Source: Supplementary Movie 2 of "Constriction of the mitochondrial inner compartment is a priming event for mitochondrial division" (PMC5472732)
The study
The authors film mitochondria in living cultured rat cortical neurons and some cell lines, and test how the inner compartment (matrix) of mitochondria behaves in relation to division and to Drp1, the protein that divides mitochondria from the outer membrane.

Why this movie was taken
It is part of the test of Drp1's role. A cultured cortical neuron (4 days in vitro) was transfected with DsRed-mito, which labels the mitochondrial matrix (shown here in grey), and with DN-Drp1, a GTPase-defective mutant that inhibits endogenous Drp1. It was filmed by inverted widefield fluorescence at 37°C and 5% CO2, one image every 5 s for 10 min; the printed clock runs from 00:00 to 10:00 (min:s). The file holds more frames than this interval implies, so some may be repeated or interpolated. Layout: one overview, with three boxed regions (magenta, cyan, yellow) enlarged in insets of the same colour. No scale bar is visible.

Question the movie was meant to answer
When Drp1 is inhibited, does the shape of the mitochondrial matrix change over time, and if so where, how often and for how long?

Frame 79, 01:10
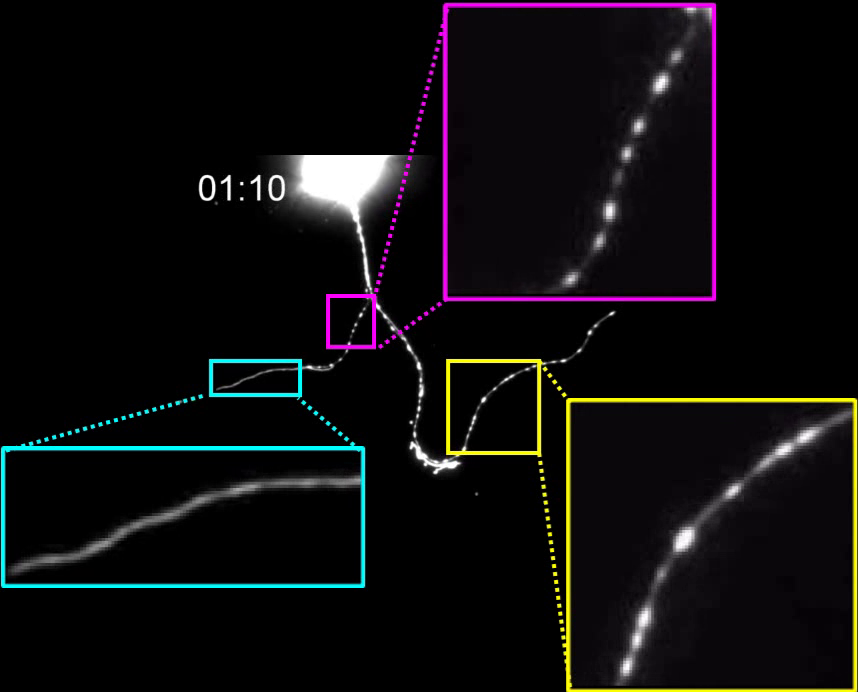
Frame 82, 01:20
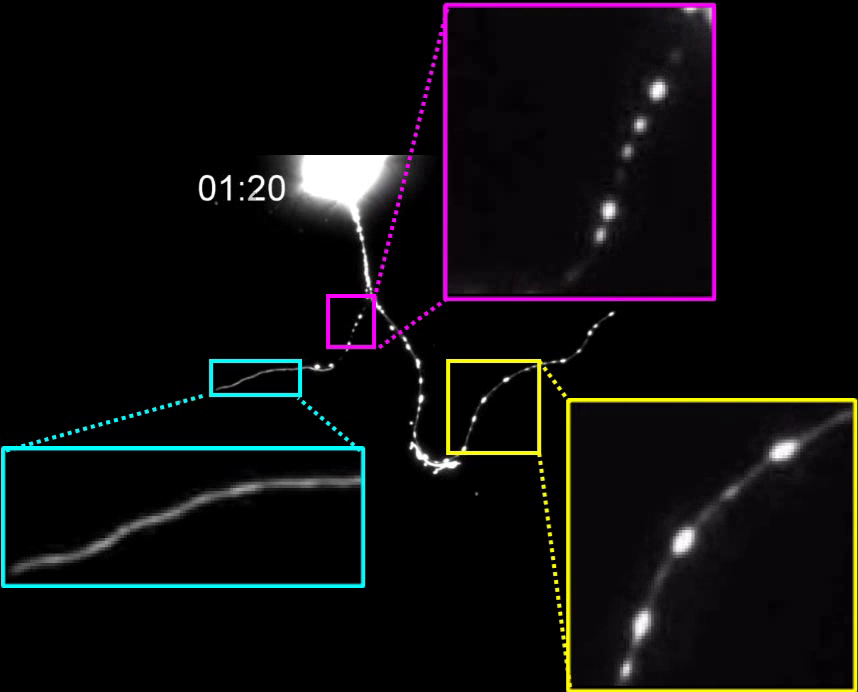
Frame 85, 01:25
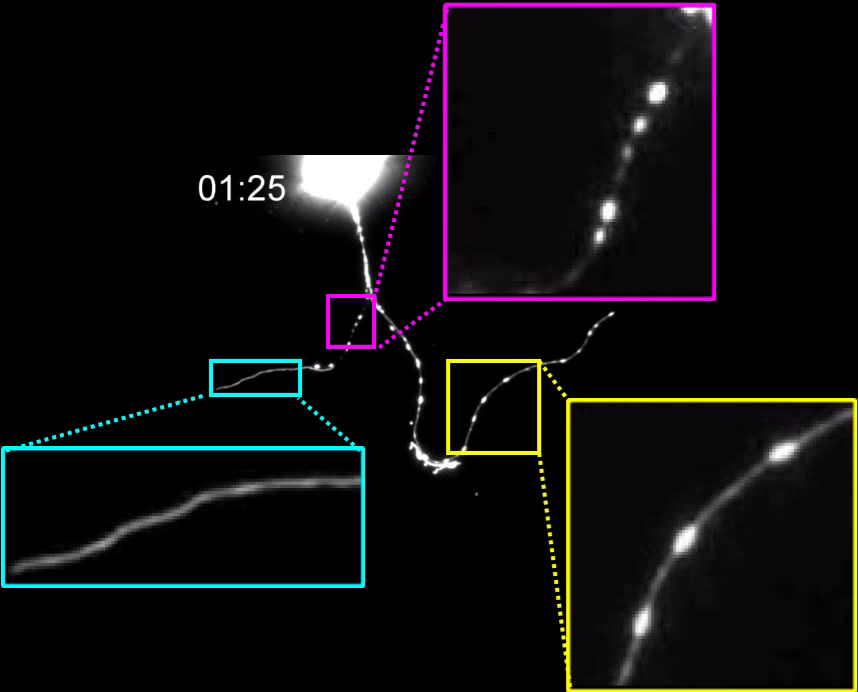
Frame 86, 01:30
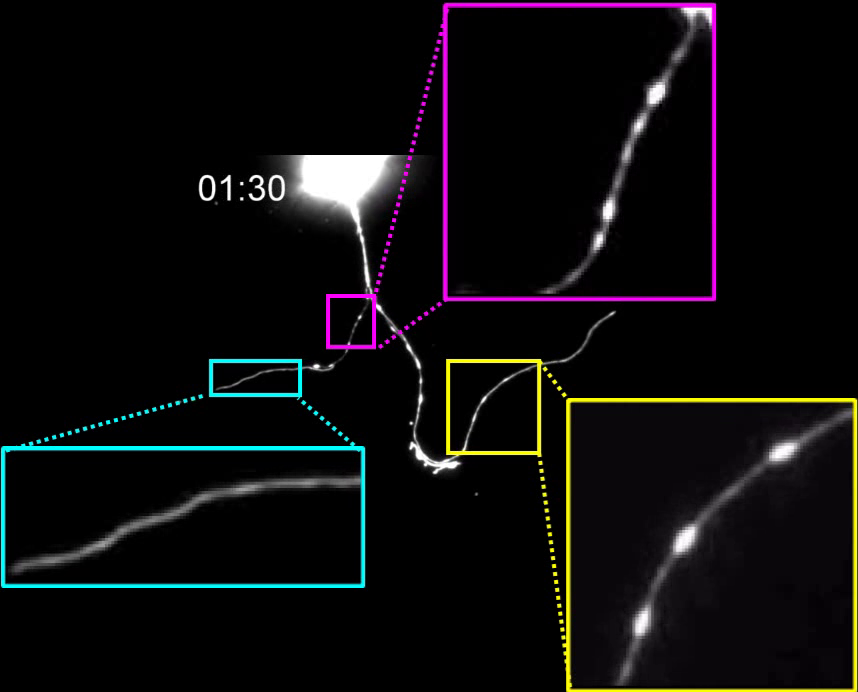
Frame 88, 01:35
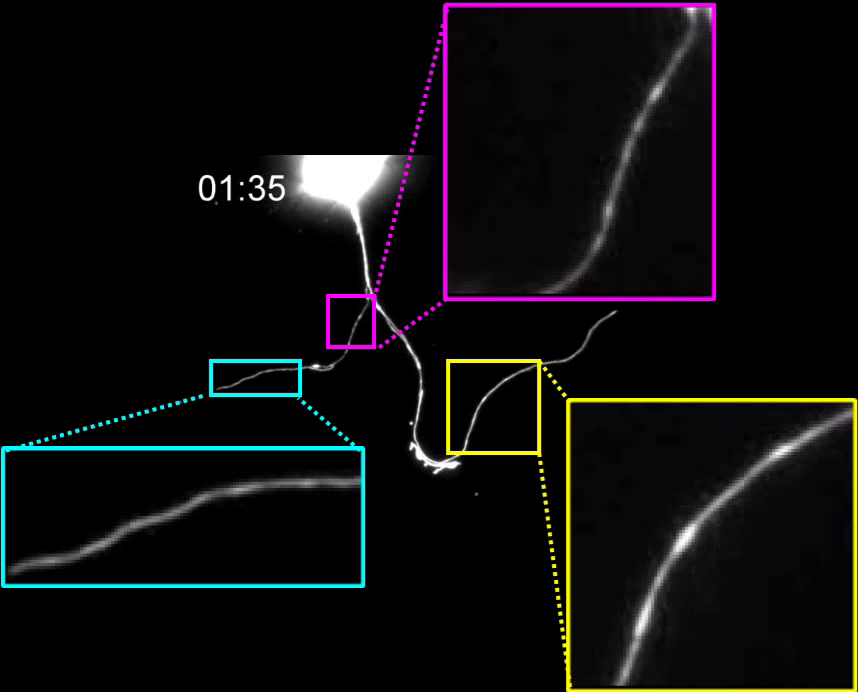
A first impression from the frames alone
Beading starts together on both sides of a branch point but stops at a mitochondrial boundary: is the synchronised unit the cell or one connected mitochondrion?. Frames: DsRed-mito is tubular at 01:05. By 01:10 it is beaded in the proximal thin branch and along the long neurite, while the distal thread, whose end lies beside the beaded strand in the same neurite, stays smooth. Knowledge: a mitochondrion with a continuous inner membrane can share its membrane potential, so a local change could spread faster than one 5 s interval. Inference: the notes favour a cell-wide signal acting on local thresholds. An alternative is one branched mitochondrion running through the branch point that fires as a unit, with the distal mitochondrion as a separate unit. A cytosolic signal would have to skip a neighbour in the same cytoplasm. Against a single unit, the two branches recover about 10 s apart, and at 09:05 the long neurite beads one frame before the thin branch. The saturated proximal region hides whether the matrix is continuous.

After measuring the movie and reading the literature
Beading stops where one mitochondrion overlaps its neighbour
In one neuron with mitochondrial division blocked, mitochondrial threads on both sides of a branch beaded in the same 5-second frame while a neighbour lying beside one of them stayed smooth, and about seven minutes later that neighbour beaded while the first stayed smooth.

What cannot be settled comes first: this is a single-channel film of one cell, so whether the matrix is continuous across the branch, and whether potential or calcium carries the event, is untested.

Neurons expressing dominant-negative Drp1 carry very long mitochondria whose matrix pinches into beads and relaxes. The first reader asked whether the unit is the cell or one connected mitochondrion.

The observation holds. In the overview, the thin branch, the trunk past the branch point and the long neurite all go from smooth to beaded between 01:05 and 01:10, while the distal thread stays at baseline. Where the two mitochondria run side by side, one strand collapses into two bright beads and the other stays smooth. Insets can trail the overview by a frame and were not used for timing.

At 08:20 the roles reverse: the distal mitochondrion beads up to its end in the same overlap while the proximal strand beside it is smooth. Opposite states are therefore clean in 2 of 3 strong events, once each way. One global signal with fixed thresholds cannot give both (inference). In this cell, which mitochondrion it is matters as well as where it lies.

Several measurements limit the conclusion. In the third strong event the trunk and long neurite bead at 09:05 and the thin branch one acquisition later, so the branches share onset in only 1 of 2 strong bouts. The distal thread, already partly beaded, also changes at 09:05, when one of its beads grows. Weak thin-branch beading follows the distal event by 15 s. The trunk near the soma is saturated, and past the branch two parallel strands both seem to constrict, which may be two mitochondria or one folded. In Movie 4, strands separated by a dark gap recover within about 20 s of each other. I put one branch-spanning or coupled unit at about 0.5 and a calcium signal with changing readiness at about 0.4; the source paper itself shows a mitochondrion with a calcium rise that does not bead.

The source paper says each mitochondrion beads in its own unsynchronised pattern, which anticipates the per-mitochondrion rule. Its text, the eight main figures and the three supplementary pages I opened do not discuss the branch, the overlap or the reverse event. The nearest paper shows dominant-negative DRP1 widening the spread of flashes through contiguous mitochondria without matrix exchange in HeLa cells. What is left is a clear new case of a known kind.

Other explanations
1. Cytosolic or ER calcium signal read by separate mitochondria whose readiness changes (about 0.4). For: paper places a matrix Ca2+ rise before beading and shows one mitochondrion with a Ca2+ rise and no beading (Fig. 5a-c); Movie 4 recovery across a gap; trunk leads thin branch, and distal thread changes, at 09:05. Against: readiness of two neighbours must reverse between 01:10 and 08:20. Not testable here: no calcium channel.
2. Light-induced beading (about 0.1 as trigger; does not compete on the unit). For: phototoxic pearl-necklace mitochondria reported when fission is restricted (PMC11853634, abstract only). Against: first bout reverses in about 20-30 s under continued imaging. Would not explain the boundary.
3. Display, focus or repeated-frame artefact (<0.02). Against: both states in one frame, roles later reversed.
4. Chance coincidence of thin and long (<0.05). Against: no circular shift matched; only 2 strong bouts, so indicative.

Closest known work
Nearest: PMC3981180 (opened at passages): in HeLa cells DRP1 K38A raises flash area about 6-fold, global in some cells; flashes and potential changes spread between contiguous mitochondria without matrix mixing. Same manipulation and coupled-unit idea. Left as new: the read-out is matrix constriction, in a neuron, across a branch, with two overlapping mitochondria in opposite states once each way.
PMC5472732 (source, opened): per-mitochondrion, unsynchronised beading; no branch or overlap.
PMC4802380 (opened at passages): redox and pH events cluster in axons, can be simultaneous in adjacent mitochondria and spread between them at 40-55 um/s; no Drp1 block.
PMC13627768 (opened at passages): review of reversible, Ca2+-triggered pearling.
PMC5331265, PMC8278022, PMC11853634: abstracts only.

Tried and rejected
Insets as timing source: can trail the overview and rescale. Continuity near the soma: saturated. Looking for a smooth strand beside a beaded one in the trunk: none; both seem to constrict. Movie 4: boxed and middle paths saturated or gap-dominated; only left and upper strands usable, and onset precedes the clip. Third event (09:05) as a clean test of the boundary: rejected, distal thread already partly beaded and changing. Late distal index (frames 284-291): unreliable, tip has retracted.

